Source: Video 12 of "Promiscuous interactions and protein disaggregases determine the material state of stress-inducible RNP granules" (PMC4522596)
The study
The authors examine RNA-protein granules (P bodies and stress granules) in budding yeast and human cells, asking what material state they have and how chaperones that take apart protein aggregates (disaggregases) affect them.

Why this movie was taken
It compares a P-body protein in yeast with and without particular disaggregases during heat stress and recovery. Live cells express Edc3, a P-body component, tagged with GFP from its own locus (green). Four panels, left to right: wild type (WT), Δhsp104, Δsse1 and Δsse2, each mutant lacking the named disaggregase. Cells are imaged at 25°C before stress, exposed to a robust heat shock at 46°C (about 1 h in the related figure), then returned to 25°C. Temperature and time are printed in the frames; the first is marked "before" and the last 172 min. Widefield fluorescence; the methods describe deconvolved maximum projections of 8–14 images. The frame interval is not stated. The scale bar is unlabelled, probably 5 µm as in the related figures.

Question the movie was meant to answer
How does the distribution and appearance of Edc3-GFP in each strain compare before, during and after heat shock?

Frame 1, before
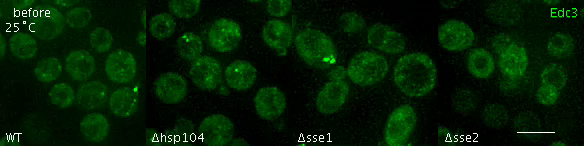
These budding yeast cells are growing at 25°C with most of their Edc3 dispersed, so few have assembled prominent P bodies. Edc3 is a scaffold that binds the decapping enzyme Dcp2 and the helicase Dhh1. When translation falls and mRNAs leave ribosomes, its many weak contacts with proteins and RNA help condense P bodies, which in other work on yeast behave like liquid droplets and dissolve readily.

Edc3-GFP accordingly fills the cytoplasm as a faintly grainy haze in all four strains. It is excluded from a large round compartment, probably the vacuole, which leaves a ring of cytoplasm in one Δsse2 cell. A few cells do carry foci: small peripheral spots in WT, dots in Δhsp104, and one bright cluster in a single Δsse1 cell. One such cell cannot establish a strain difference. Several Δsse1 cells look larger, but the sample is small.

Heat will both halt translation and unfold proteins. Hsp104 threads proteins out of aggregates, working with Hsp70, while the Hsp110s Sse1 and Sse2 speed Hsp70's nucleotide exchange; Sse1 is normally the more abundant. The experiment therefore asks whether heat drives Edc3 into assemblies, and whether clearing them afterwards requires these chaperones or can happen without each one.

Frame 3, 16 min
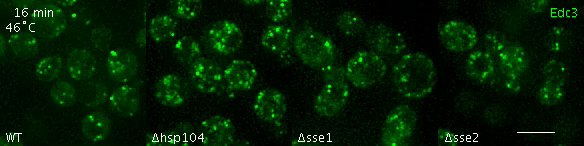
Heat is driving Edc3 out of the dispersed pool and into many small cytoplasmic assemblies in all four strains, so none of these chaperones is individually needed to form them. Foci multiply as the haze between them thins, most clearly in Δhsp104. That suggests existing Edc3 is redistributing, since protein synthesis probably collapses at 46°C. The foci stay in the cytoplasm, strung around the vacuole in the ringed Δsse2 cell and the large Δsse1 cell.

The likely trigger is mRNA leaving ribosomes and giving Edc3, Dcp2 and Dhh1 more RNA to bind. Heat-damaged proteins could also be drawing Edc3 into aggregates, and location alone cannot separate the two.

The mutants, especially Δhsp104, already have many foci at 11 min, whereas most WT cells are still sparse and gain clear foci by 16 min. Chaperones may delay assembly, but few cells, differing brightness and focus make this tentative.

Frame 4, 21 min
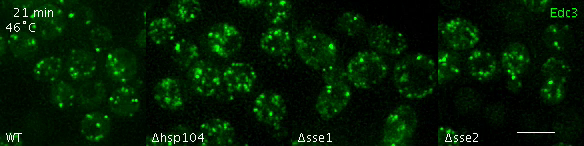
Edc3 is still moving from the dispersed pool into assemblies, now more slowly, as the pattern set by 16 min mostly sharpens. In the ringed Δsse2 cell the cytoplasm between foci has darkened, and more distinct foci now line the strip around the vacuole. Its upper neighbour also resolves into more separate dots. This fits continued recruitment from a shrinking soluble pool, although a slight focus change could add to it. Several WT cells also show more small foci, so WT appears to be catching up, which fits a delay rather than a block.

The assemblies remain numerous and small instead of merging into a few large bodies, even where they sit side by side. Liquid droplets would be expected to fuse when they touch, so the foci may be poorly mobile, too viscous to coalesce, or simply separate below the resolution. Five minutes cannot decide this; dissolution after cooling will be a more telling test.

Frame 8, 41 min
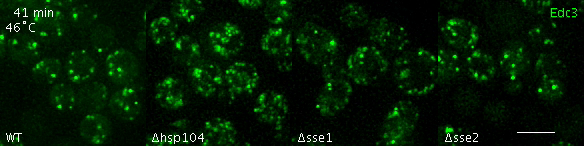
The Edc3 assemblies have reached a plateau: over twenty more minutes at 46°C all four strains keep many small, separate cytoplasmic foci, with neither clear dissolution nor general coarsening. Most of the redistribution therefore happened in the first 20 minutes or so. The strains differ in how still the foci are. In Δhsp104 and Δsse1 cells the pattern is nearly the same from one frame to the next: one large Δsse1 cell keeps its bright cluster in the same place, and two neighbouring foci in the cell below stay side by side without merging. In several WT cells and some Δsse2 cells the foci rearrange more; two bright bodies appear on the clear side of the large WT cell at 36 min and are elsewhere by 41 min.

The earlier suspicion that these assemblies are not freely fusing droplets therefore fits Δhsp104 and Δsse1 better than WT. Other work shows that acidified yeast cytoplasm can become solid-like (in starved or energy-depleted cells, PMC4850707), which could hold even liquid bodies apart, but the moving WT foci argue against a uniformly frozen cytoplasm here. One Δsse2 cell ends with fewer, brighter foci, but focus varies too much to call this fusion.

WT now holds clear foci too, though still generally fewer than Δhsp104. Normal chaperone levels evidently do not prevent or clear these assemblies while the heat lasts.

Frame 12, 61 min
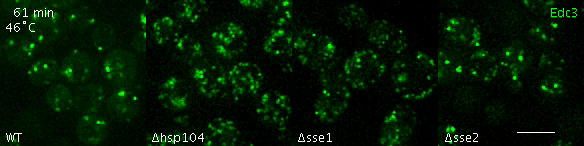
During the last third of the heat shock the strains diverge further: WT cells concentrate Edc3 into fewer, bright and mobile assemblies, their clear foci falling by roughly a third, while Δhsp104 and Δsse1 cells keep as many small ones as before. One large WT cell begins with several foci along one side and ends with one dominant focus and faint remnants; its lower neighbour also loses most of its lesser foci. The brightest WT foci change position every few minutes, whereas the Δhsp104 and Δsse1 patterns are almost unchanged between frames.

WT foci could be fusing, or small ones could be dissolving and feeding larger ones; five-minute sampling and focus drift prevent a choice. Hsp104 and Sse1, working with Hsp70, probably limit misfolded protein that would otherwise pin or seed many small assemblies. Δsse2 cells are mixed: several end with fewer, bright foci, consistent with Sse1 covering for Sse2, but the upper cell keeps many small ones throughout, and the sample is small.

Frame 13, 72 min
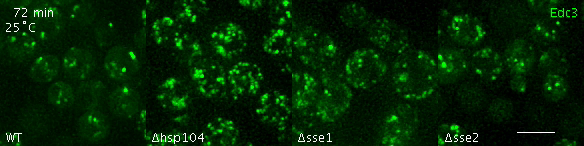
With the heat off, WT cells are beginning to return Edc3 to the dispersed pool, while Δhsp104 cells have hardly responded. Several WT cells now hold fainter, smaller foci in a more even cytoplasmic haze, although one large cell keeps its bright foci in new positions. Δhsp104 cells retain dense sets of bright foci in much the same arrangement, so cooling alone does not quickly dissolve them. Hsp104, with Hsp70, probably extracts protein from the heat-formed assemblies or the misfolded material holding them.

Δsse1 cells are also slow: one bright focus and its neighbour still sit side by side, unmerged, which again suggests limited mobility. Their cytoplasm looks hazier, but the background rose too, so release of Edc3 is uncertain. Some Δsse2 cells also look hazier and have weaker foci, yet the upper one still carries the many small foci it held in the heat, so this strain cannot simply be grouped with WT. Focus may have shifted on cooling.

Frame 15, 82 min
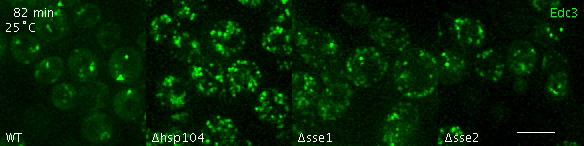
WT cells continue to recover through the second ten minutes of cooling. Edc3 fills an even cytoplasmic haze around a darker vacuole, and most cells keep only one or two bright foci with faint remnants. Dissolution is not uniform: the lowest cell loses its paired foci to a dim patch, while a cell higher up shows a short row of bright dots at one edge and, five minutes later, one dominant focus on the opposite side. Many WT foci therefore move freely, though not all: the lower right cell keeps one bright focus at the same edge throughout. Some Edc3 is probably being consolidated while some is released. Fusion and exchange through the soluble pool both remain possible.

Δhsp104 cells keep almost the same dense constellation of foci, with little new haze. Because most cooled WT foci roam, these are probably held by unresolved misfolded protein that Hsp104 would normally extract. A companion movie from the same study supports this: during recovery Edc3 foci overlap aggregates of a misfolding-prone luciferase more when Hsp104 is scarce than when it is plentiful. Δsse1 foci also stay in place, but many smaller ones dim slightly, suggesting slow release. Δsse2 cells remain mixed: some bright foci shrink, yet the upper cell keeps many.

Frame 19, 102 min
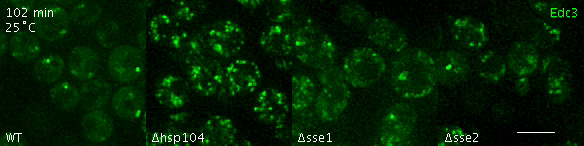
Most WT cells have now returned nearly all their Edc3 to the dispersed pool, with mobile P bodies in a few. In the large WT cell, two separate bright foci change places from frame to frame and lie side by side at 97 min, and only one remains by 102 min, at the opposite edge. Fusion would explain one body, but the survivor holds only about half the focus signal of the pair, so one has more probably dissolved or left the imaged volume. Its left neighbour loses its bright focus within five minutes and keeps only dim remnants.

Δsse1 cells are recovering slowly: many small foci fade into an even cytoplasmic haze, especially in the central cell, so Δsse1 resembled Δhsp104 during the heat but parts from it in recovery. Losing Sse1 probably slows Hsp70-dependent clearance, with Sse2 giving partial cover. The bright cluster beside the vacuole in the large Δsse1 cell, held at that spot from 16 to 82 min, is missing from 87 to 97 min and back in the same place at 102 min. It more probably slipped out of focus and returned than formed anew.

Δhsp104 cells still hold dense foci in nearly the same places after about 40 min of cooling, so Hsp104 looks the most critical here. Δsse2 cells stay mixed: one bright focus moves, while the upper cell keeps many.

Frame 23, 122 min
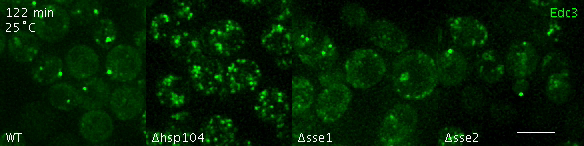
By about an hour after cooling, WT cells keep most Edc3 dispersed but also hold a few compact, mobile foci that look like ordinary P bodies rather than heat remnants. Two lower WT cells with only haze at 117 min each show a sharp dot at 122 min, and foci in their neighbours change position between frames. One is drawn out at 112 min, probably by moving during the z-stack. Edc3 may be condensing anew, but one of those two cells had already carried a bright focus from 102 to 112 min, so its dot may simply have left the imaged volume for one frame. Recovery has at least stopped being a steady loss of foci.

Some mutant cells now show this behaviour too. One Δsse1 cell, whose bright focus had sat at one edge from early in the heat until 112 min, holds four compact foci at 117 min, which then rearrange while its finer speckles fade. Either its old assembly has loosened or mobile bodies have joined it. The large Δsse1 cell's cluster stays where it formed in the heat and so is probably a remnant. A small Δsse2 cell has one roaming focus, while the upper cell keeps many. Δhsp104 cells remain essentially unchanged, supporting a need for Hsp104 in clearance.

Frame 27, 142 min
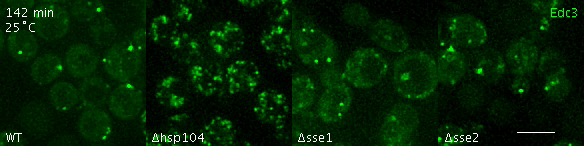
WT cells are now keeping mobile P bodies within a largely dispersed Edc3 pool, rather than clearing them completely. In the large WT cell, one bright body roams from edge to edge for 20 minutes, briefly looking two-lobed, and its signal more than doubles between 122 and 127 min, which suggests it is gathering Edc3. Its lower neighbour, which held a focus at 117 min and only haze at 122 min, has a bright one again from 127 to 142 min; that body may have re-formed or briefly left the imaged volume. A dot in the central cell is gone within five minutes. More cells carry foci than before heating, so translation may not have fully recovered, or long imaging may be stressing them.

Δsse1 cells are catching up: the lower cell swaps faint speckles for one compact focus, then two, while the large cell's cluster stays put. Old and new assemblies therefore probably coexist in this strain. Δsse2 cells also show roaming foci, and the upper cell's many foci finally dim, which suggests slow clearance. Δhsp104 foci remain in place about 80 minutes after cooling, so Hsp70 with its Hsp110 partners evidently cannot readily clear them without Hsp104.

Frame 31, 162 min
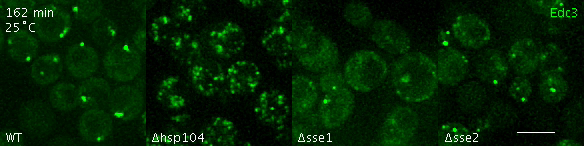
WT cells are now rearranging their P bodies, not just keeping them, and probably turning them over: foci appear, collect and vanish within minutes. The central WT cell has only haze at 147 min, paired foci from 152 min that travel together to another edge by 157 min, and one focus at 162 min. The lower right cell loses its bright body by 152 min, shows several small dots and a two-lobed focus at 157 min, then one broad, elongated body that could be several foci too close to resolve. Both sequences fit Edc3 condensing and then gathering, perhaps by liquid-like fusion, although foci could also dissolve or leave the imaged volume.

Δsse1 cells show similar turnover: foci disappear from the lower cell by 152 min and two return at 162 min, while the large cell's heat-formed cluster stays put. Recovered P-body dynamics thus do not require that every remnant be cleared. The ringed Δsse2 cell lacks its bright focus at 147 min and holds one again from 152 min, which moves to the cell edge, while the upper cell's remnants persist but are dimmer. Δhsp104 foci hold their arrangement about 100 minutes after cooling, which suggests most of their Edc3 remains trapped.

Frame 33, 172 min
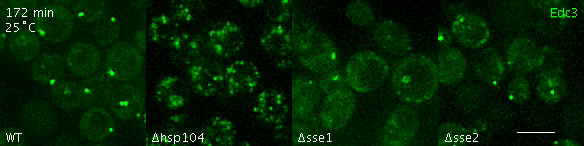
WT cells finish with most Edc3 dispersed and P bodies still rearranging about 110 minutes after cooling. The central WT cell's focus moves inward and is gone by 172 min, although it could have left the imaged volume. The large cell's focus crosses the cell to another edge. The lower right cell's broad body gives way to a bright focus at the far edge and a dimmer one at 167 min, then a touching pair at 172 min, so its Edc3 separates as well as gathers.

Δsse1 cells still gain and lose foci: the lower cell loses its foci while two neighbours hold bright ones, and the large cell's cluster stays put. Δsse2 cells pair roaming foci with the upper cell's lingering remnants.

Δhsp104 cells barely change in pattern and do not return to their mostly dispersed state before heating. Their foci have dimmed since cooling began, but the haze dimmed with them, so bleaching is likelier than release. Hsp104 is therefore dispensable for assembly but apparently needed for timely clearance, probably by extracting trapped protein. Losing Sse1 or Sse2 delays recovery without blocking it; in other work, deleting either one alone did not impair Hsp104-dependent reactivation of aggregated luciferase (reviewed in PMC5440654), so the two probably cover for each other.

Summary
Edc3 is a P-body scaffold that condenses with mRNA and decapping proteins when translation falls. At 25°C, cells of all four strains keep most Edc3 dispersed. At 46°C it moves into many cytoplasmic foci by 16 min as the soluble haze thins, and the pattern is largely set by 21–41 min. The foci are nearly stationary in Δhsp104 and Δsse1 cells but rearrange in several WT cells even in this period. By 61 min, still in the heat, WT cells hold fewer, bright, mobile foci, whereas Δhsp104 and Δsse1 cells keep many small ones. After cooling, WT cells disperse much of their Edc3 by 82 min and most by 102 min, then keep compact, mobile P bodies that come and go. Δsse1 cells clear most of their small foci more slowly, largely between 82 and 122 min, and Δsse2 cells vary. Δhsp104 cells keep dense, nearly stationary foci to 172 min. Hsp104, working with Hsp70, probably extracts Edc3 or misfolded protein holding it; Sse1 and perhaps Sse2 probably speed this work. This movie shows neither chaperone activity nor misfolded protein directly, but in a companion movie Edc3 foci overlap misfolding-prone luciferase more during recovery when Hsp104 is low than when it is high.

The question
The movie answers this clearly for WT and Δhsp104, and partly for the others. Before heat, Edc3 is mostly diffuse in every strain, with occasional foci. At 41 min all strains carry many foci, generally fewer in WT. At 82 min WT cells have a haze with one or two bright foci, while Δhsp104 cells remain densely punctate. At 122 and 172 min WT and most Δsse1 cells are mainly diffuse with compact foci, Δsse2 cells mix roaming foci with remnants, and Δhsp104 cells have barely recovered. Few cells, differing brightness and focus drift limit the Δsse1 and Δsse2 comparison; part of the Δsse1 change at 102 min may be a focus shift. Appearance alone cannot establish material state, and no WT fusion is shown cleanly: when two touching foci become one between 97 and 102 min, about half the focus signal is lost.

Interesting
First, WT cells consolidate Edc3 while still at 46°C (clear foci fall by roughly a third from 41 to 61 min). Chaperones may remodel assemblies before heat ends. I am moderately sure of the consolidation but not of its cause; faster imaging, FRAP and acute Hsp104 inhibition during heat would test it.

Second, more WT cells carry bright, mobile foci at 122–172 min than before heating. The matching movie of the stress-granule protein Nrp1 shows WT cells nearly free of bright foci by then, so this looks specific to P bodies rather than a return of stress granules. Translation may remain depressed, or imaging may stress the cells. I am fairly sure of the foci and unsure of the cause; polysome profiles, cycloheximide (which traps mRNA on ribosomes) and unheated imaged controls would separate these.

Third, the large Δsse1 cell keeps a stationary cluster at one spot beside its vacuole from 16 to 172 min, apart from 87–97 min when it is probably out of focus, while a neighbour whose bright focus stayed put until 112 min later shows roaming foci. Old aggregated and new dynamic Edc3 may coexist in this strain. With one such cluster, I hold this tentatively; photoconvertible Edc3 with a misfolded-protein marker and Hsp104-mCherry could distinguish old from new material and show what the cluster contains.

